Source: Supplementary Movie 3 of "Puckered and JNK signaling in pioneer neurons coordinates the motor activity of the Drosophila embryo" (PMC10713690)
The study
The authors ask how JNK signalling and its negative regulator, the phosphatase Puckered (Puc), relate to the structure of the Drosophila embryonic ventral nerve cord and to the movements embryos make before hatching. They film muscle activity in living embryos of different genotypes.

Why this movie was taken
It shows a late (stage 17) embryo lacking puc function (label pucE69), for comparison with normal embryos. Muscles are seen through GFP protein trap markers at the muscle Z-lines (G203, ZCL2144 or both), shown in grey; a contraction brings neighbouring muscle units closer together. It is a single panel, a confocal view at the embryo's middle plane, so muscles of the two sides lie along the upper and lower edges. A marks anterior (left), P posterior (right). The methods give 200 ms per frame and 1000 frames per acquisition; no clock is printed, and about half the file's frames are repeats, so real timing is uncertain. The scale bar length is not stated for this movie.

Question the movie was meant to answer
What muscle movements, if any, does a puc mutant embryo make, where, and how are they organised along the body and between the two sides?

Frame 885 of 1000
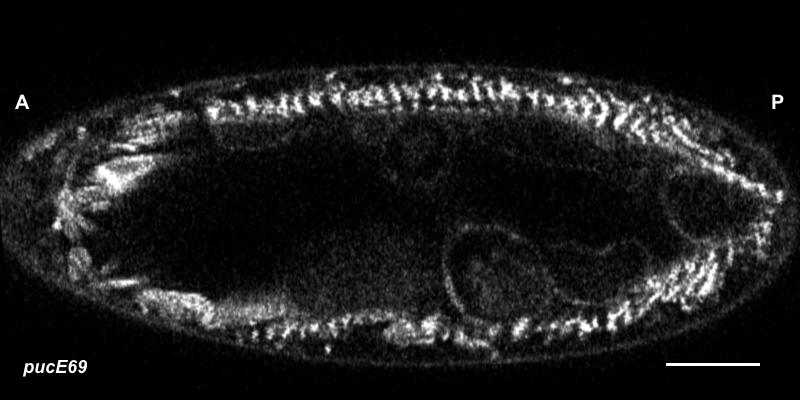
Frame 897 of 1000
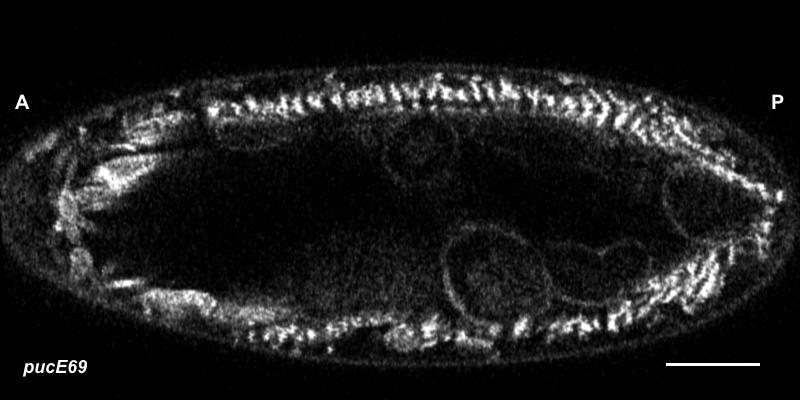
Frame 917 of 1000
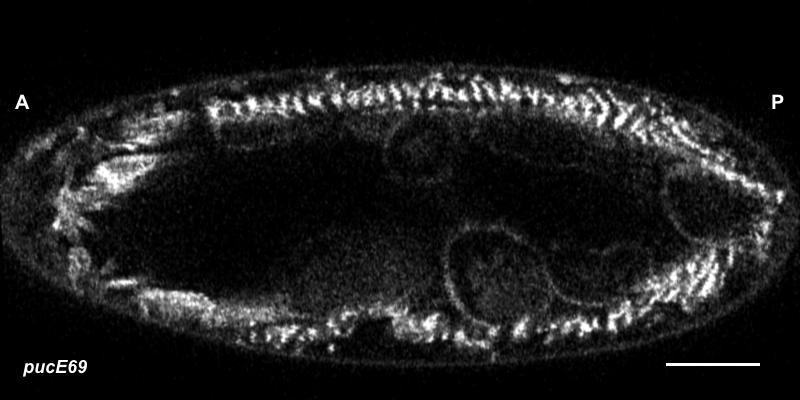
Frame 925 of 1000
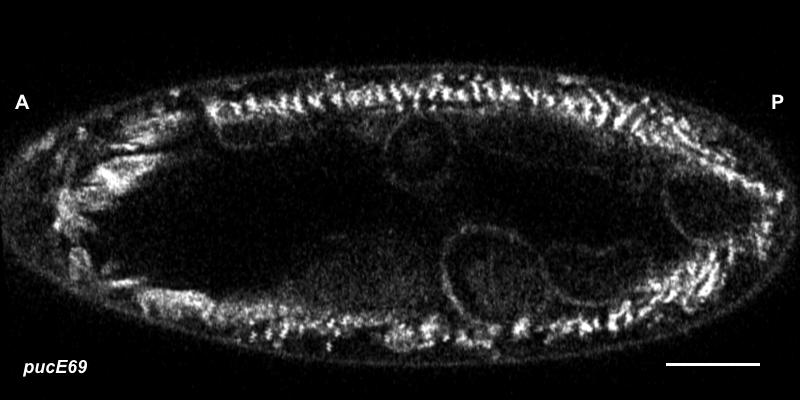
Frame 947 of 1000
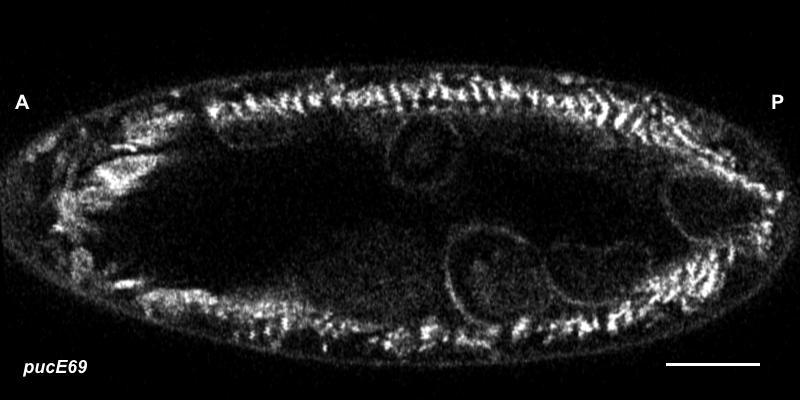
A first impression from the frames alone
Shared wall landmark is pulled toward whichever neighbouring unit is active, like a tug-of-war. Seen: the two neighbours take opposite states repeatedly (around 885, 921-931 and 947-961). The bright wall spot between them lies further headward when the anterior unit is bowed in (884, 947) and further tailward when the midbody unit is strongly lifted (917; earlier 29, 115, 542-571). It returns to an intermediate place when both are low. Inference: if the spot marks a shared attachment, its reversal of direction suggests that each unit generates tension in its turn. Passive recoil of one unit, or tissue sliding through the optical section, explains this less well. The handover runs both ways, so it resembles reciprocal activity in a two-unit module more than a directed crawling wave. Such a module could be neural (local inhibition between segments) or mechanical (stretch of one unit triggering or unloading the other).

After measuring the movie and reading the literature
Contracting muscle unit pulls a shared wall point
In one fly embryo lacking puc, a body-wall point between two neighbouring muscle units shifts a few pixels toward the contracting one, as also happens in a normal embryo; the units swap activity directly at only 4 of 9 late onsets, so true turn-taking is not established.

No test of cause was possible: this is a single movie of muscle shape in one puc embryo, without calcium, silencing or a second mutant. The one decisive test that could be run, anticorrelation over the whole record, came out against a standing two-unit module (r=-0.13, p=0.16).

What is seen is the movement of the wall point. The first reader described a spot drawn toward whichever neighbouring unit is bowed in. It goes headward in 4 of 4 clear anterior events, by 2 to 5 pixels. It goes cleanly tailward in 4 of 7 midbody events, by 1 to 2 pixels from its local resting place; two more coincide with settling of the whole embryo and one, at 961, shows no shift. Noise is 0.34 pixel. In 3 of 4 anterior events the far end of that unit moves the other way, so the unit shortens; at 947 it does not, as the front unit is pulling too. For the midbody unit two-ended shortening is weak, and before frame 650 its rear landmark moves with the spot.

The pull is ordinary. In the one wild-type event that could be measured, wall spots moved 5.2 and 4.4 pixels toward a lone contracting unit and returned. A contracting segment tugs its borders, with or without puc.

The turn-taking is weaker. From 811 to 1000 the units are anticorrelated (r=-0.59), and both are on in 4 of 95 frames against 12 expected by shuffling (p=0.026). But window and thresholds were chosen after viewing. Only 4 of 9 main onsets are direct handovers, two in each direction. Twice the units rise together, once the midbody unit restarts while its neighbour is quiet, and the other two are unclear. The swaps have zero measurable lag, so no leader can be named. Short forward and backward fragments, chance timing of twitches, or a contracting neighbour pulling the other flat all remain open.

The source paper reports twitches and incomplete peristalsis in puc embryos; its two displays of puc muscle movement, Fig. 1d and Supplementary Fig. 1e, do not show this exchange. The nearest opened paper, on a larval circuit, describes contraction of one segment with relaxation of the adjacent anterior one. What is left as new is four swaps in one pair of units. I score it low: sound mechanics of a known kind, with an unproven hint of local exclusion. Counting onsets and handovers in many puc and stage A wild-type embryos would decide whether there is anything more.

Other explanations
1) Drift, focus or whole-flank translation as the main cause: against, as the front end of A moves oppositely in 3 of 4 events and the opposite flank stays still late (coefficients below 0.3 px). It does explain part of the shifts at 29, 115 and 157-230, and may add to 947. 0.05.
2) One unit active (A), the other passively recoiling or folding: A convergence is clear, M convergence is weak and absent before 650. Against: M alone shifts the spot tailward at 542-571 and 636 while A is quiet. 0.15.
3) Independent twitches in a busy period, overlap avoided by chance or because a contracting neighbour pulls the other flat: only 4 of 9 onsets are direct handovers, p=0.026 on few events in a chosen window. Not excluded. 0.5 for the alternation.
4) Short forward and backward peristaltic fragments: compatible with handovers both ways; zero lag gives no travel direction. Not separable from 3.
5) Tissue sliding through one optical plane: contributes to gap scores and landmark loss; does not explain two-sided convergence. 0.05 as main cause.
6) Reciprocal inhibition or stretch-triggered handover: untested. 0.15.

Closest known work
Nearest opened: PMC4829418 (passages): larval GDL/A27h circuit; contraction of one segment accompanies relaxation of the adjacent anterior one, and its end allows the next to contract. Same: neighbours in opposite states. Different: larval waves with circuit evidence, versus one-sided events in one puc embryo. Also opened as passages: PMC10713690 (source): same movie, twitches and incomplete peristalsis, no neighbour analysis; PMC3616270: nearest-neighbour excitation-inhibition model running both ways, with neighbours overlapping in a wave; PMC9199175: larval body as a chain of similar spring-damper segments with tracked boundaries. Abstract only: PMC3631234, uncoordinated embryonic peristalsis maturing late. Left as new: four two-way swaps between one pair of units in one puc embryo. The 2008 study of embryonic motor coordination was not found in this library and is not used as a test.

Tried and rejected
Against the reading: full-record anticorrelation -0.13 (p=0.16) and -0.05 by the lift measure (p=0.39); lift measure late -0.41; 5 of 9 onsets are not handovers; A and M rise together at 815-819; M restarts at 907 with A quiet; spot not tailward at 961; front end of A not opposite at 947; x~430 moves with the spot before 650, so M convergence fails there; frames 29 and 115 are confounded by settling; run-shuffle p=0.026 uses post-hoc thresholds, and its single-frame A runs make it fragile; circular-shift p-values are optimistic. A deformation measure gives A vs M +0.01 for 650-1000 and -0.43 for 811-1000.
Other pairs, 811-1000: front vs A -0.07, front vs M -0.07, M vs next posterior +0.78 (probably spread of the pull). Not relied on: cuticle template, x~298 spot, x~268 and x~345 muscle templates (jumps or search limits). Movie 2 maps mix head movement and position jumps. A check used a wrong crop, replaced by checks.

